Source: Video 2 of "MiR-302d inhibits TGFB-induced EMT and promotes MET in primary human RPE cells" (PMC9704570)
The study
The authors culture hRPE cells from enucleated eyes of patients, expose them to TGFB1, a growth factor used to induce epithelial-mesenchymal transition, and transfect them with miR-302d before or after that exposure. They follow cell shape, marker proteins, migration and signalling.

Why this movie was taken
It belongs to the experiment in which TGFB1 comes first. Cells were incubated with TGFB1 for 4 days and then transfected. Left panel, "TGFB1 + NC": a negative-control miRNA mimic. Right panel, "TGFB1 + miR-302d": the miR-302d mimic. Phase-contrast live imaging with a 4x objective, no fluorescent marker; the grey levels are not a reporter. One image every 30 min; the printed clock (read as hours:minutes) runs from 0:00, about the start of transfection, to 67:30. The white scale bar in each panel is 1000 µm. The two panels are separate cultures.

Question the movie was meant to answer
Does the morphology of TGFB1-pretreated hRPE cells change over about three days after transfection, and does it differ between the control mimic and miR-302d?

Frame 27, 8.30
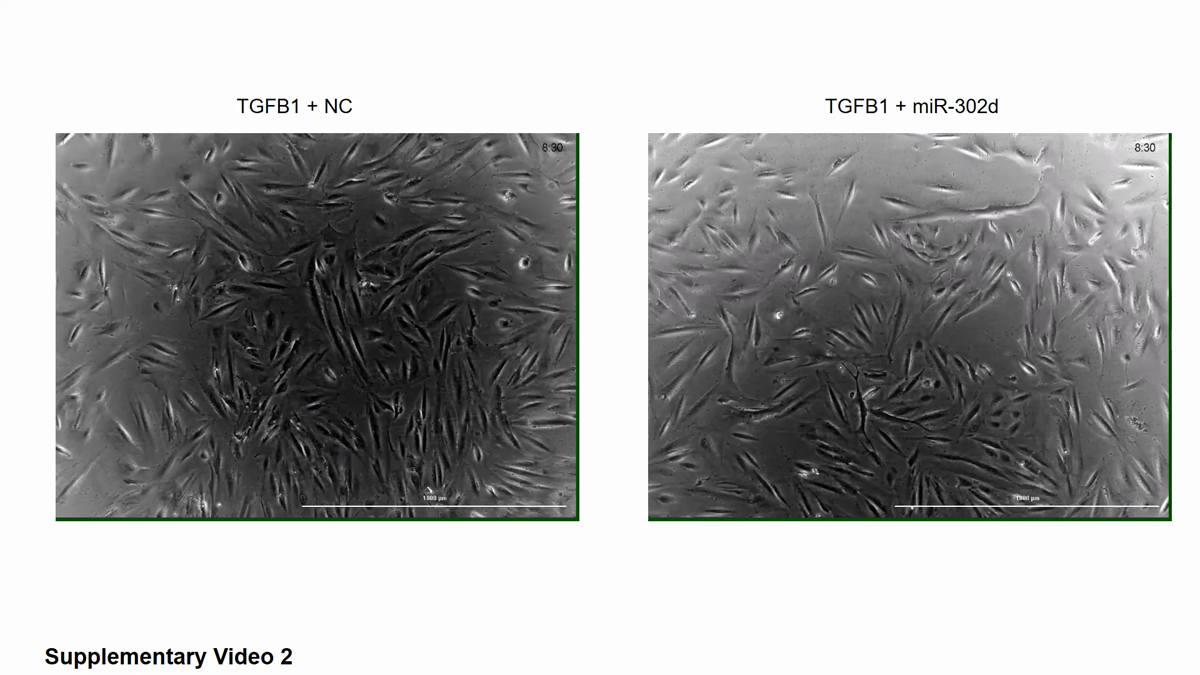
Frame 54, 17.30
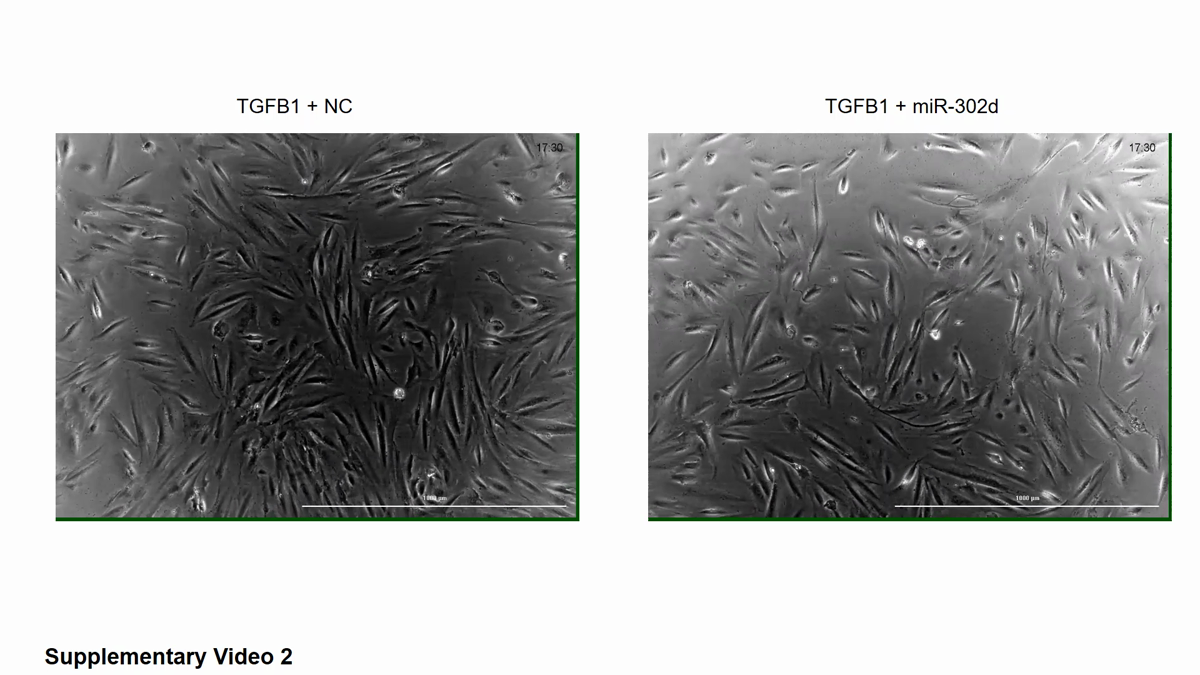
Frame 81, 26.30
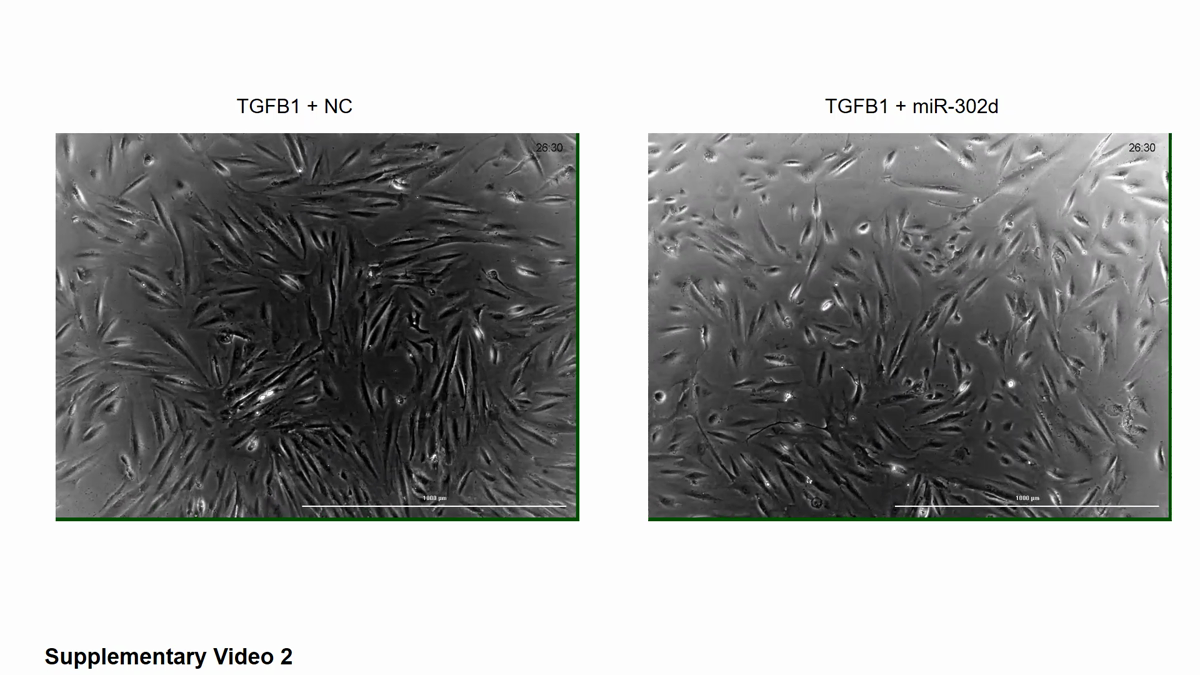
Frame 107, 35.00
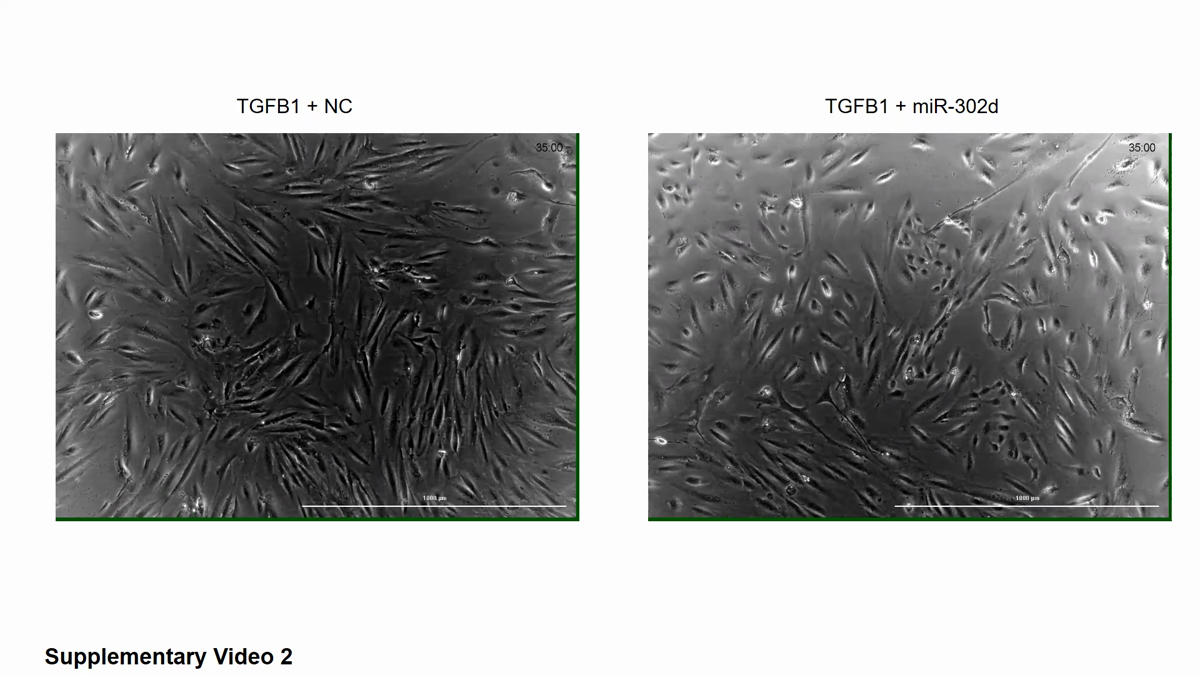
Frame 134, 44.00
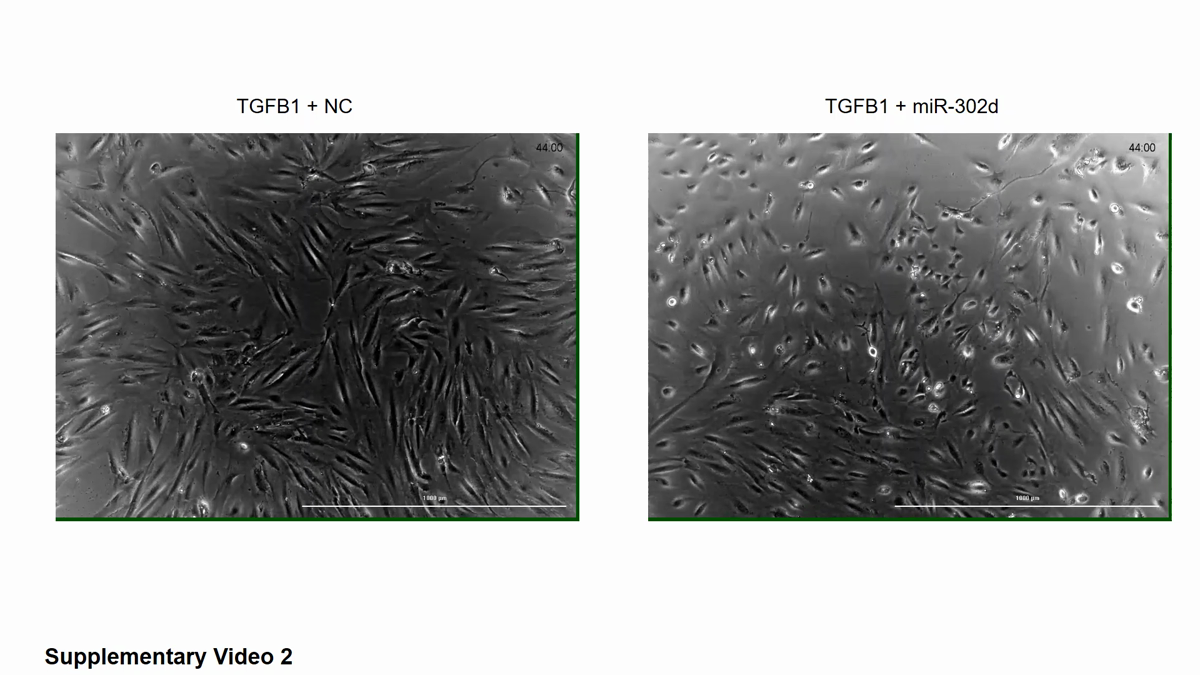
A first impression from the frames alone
Compact islands grow from small cells already present before the mimic could plausibly act. Seen: by about 4:00-5:30 a few small angular cells sit in an otherwise clear, flat area of the lower stream, and a nest of short cells lies beside the sparse zone; both sites later become the compact islands. Established: mimic effects need uptake, Argonaute loading and protein turnover. Inference: some primary cells may have resisted or incompletely entered the TGFB1-induced state, and miR-302d may select or expand these holdouts instead of (or as well as) reversing mesenchymal cells. This would change how the rescue experiment is read.

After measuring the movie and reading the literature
Reversal island grew from a group already there
In one dish of eye cells meant to show a microRNA reversing a scar-like change, the most striking patch of compact cells stands where about a dozen short cells were already grouped at time zero, and at least its early growth came from those cells dividing.

What cannot be tested comes first. There is one miR-302d field, no marker at time zero, no labelled lineage and no matching nest in the control. So TGFB1 resistance and selection by miR-302d remain inference.

Retinal pigment epithelial cells were pushed into a spindle shape with TGFB1, then given miR-302d. The paper reads the compact cells that follow as reversal. The first reader suggested that compact islands came from cells already small at the start.

For the main island this holds for its early growth. A group of short cells lies under the edge of the sparse zone at 0:00; 11-13 can be counted by 8-10 h. They are smaller than other cells by 3 h but at 0 h hardly shorter and no rounder, and they too become compact later. Traced back from 25 h to 8 h, 12 of 16 cells could be followed and all 12 came from the group, none from a long cell. From 36 h the picture weakens: 12 of 16 lead into the group at 20 h, and only 11 of 18 reach 8 h, 10 in the group but merged onto four ancestors. About 13 divisions are visible inside it; none of 320 discs elsewhere in the panel or 400 in the control had as many division-like events. The lower group also starts as four small cells and divides, but identities are lost after about 26 h.

Selection does not explain the whole field. Outside both sites aspect ratio falls from about 3.1 to 2.0 and long objects from 50 to 13 per frame, mostly after 25 h, while the control changes little. Yet single spindles were not caught converting: in unbroken 10-hour tracks, 8 of 70 long cells became short with miR-302d and 17 of 101 in the control. Division-like events are more frequent outside the nest late in the miR-302d panel (median 8 against 2 per disc), so shortening at division is a live alternative. Those tracks cover only a fifth to a quarter of cells, so conversion is not excluded. The two fields also began unequal.

Fig 6A prints this field, with group and island in the same place, without remark in the text read; Fig 6B and Figs 7-8 show population shape and marker changes at later times. A growing minority in RPE culture is a known idea; reversal papers I read in part report population measures.

The modest lesson: the eye-catching island is weak evidence for reversal. Staining at 0 h and labelled spindles would decide the rest.

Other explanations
1) Main island by conversion or entry of neighbouring spindles: ~10% for most cells at 25 h, ~25% for most at 36 h; a minority contribution is not excluded. For the lower island after 26 h and the top-left compact area it stays open. 2) Cells in the nest are short from crowding or a small-cell clone, not TGFB1 resistance: ~45%; supported by similar AR at 0 h and by their own later rounding. 3) miR-302d already acting before 0:00: ~5%; AR outside does not fall until ~20-25 h, and the paper finds no ratio difference at 24 h. 4) Non-RPE contaminant or progenitor-like clone: ~15%, no marker. 5) Shortening elsewhere through division rather than reversal: plausible (~50%); events per disc at 37-67 h are median 8 with miR-302d against 2 with NC, and unbroken tracks do not shorten more than NC. These tracks are only ~20-27% of cells and favour quiet ones, so conversion is not excluded. 6) Unequal start: miR panel AR 2.5 against NC 3.15 at 0-1.5 h, a confound. 7) Optical artefact: rejected, seen after flattening and followed through divisions.

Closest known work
Nearest opened: PMC9704570, the source; same field, read as reversal, no lineage or island origin described. PMC10854871 (passages read): review stating that RPE growth in culture is assumed to come mainly from a stem-like subpopulation; same idea of an expanding minority, different setting. PMC4491894 (passages read): TGFB-pathway inhibitors restore mesenchymal RPE, by bulk expression; my word search found no islands or selection test. PMC12346381 (passages read): nintedanib reverses TGFB2-induced shape in RPE from day 2, population measures in the passages read. Listed only: PMC12447320, PMC6722449. Left as new: only the in-movie evidence that one prominent island in this rescue assay was seeded before transfection could act.

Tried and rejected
Rejected: that island expansion explains the whole rescue (field-wide change outside both sites; marker falls in Figs 7, 8). Withdrawn from my earlier draft: that real single-cell shortening across the field was likely; unbroken tracks showed no excess over NC (8 of 70 against 17 of 101). Failed: median-filter segmentation (no output). Limits: backward tracker merges cells at division (10 traces onto 4 ancestors); about half of 20 sampled outside events were true divisions; hand-following of spindles in right, left and lower-left areas was too sparse; nest segmentation misses cells (10 segmented against 11-13 or more by eye).

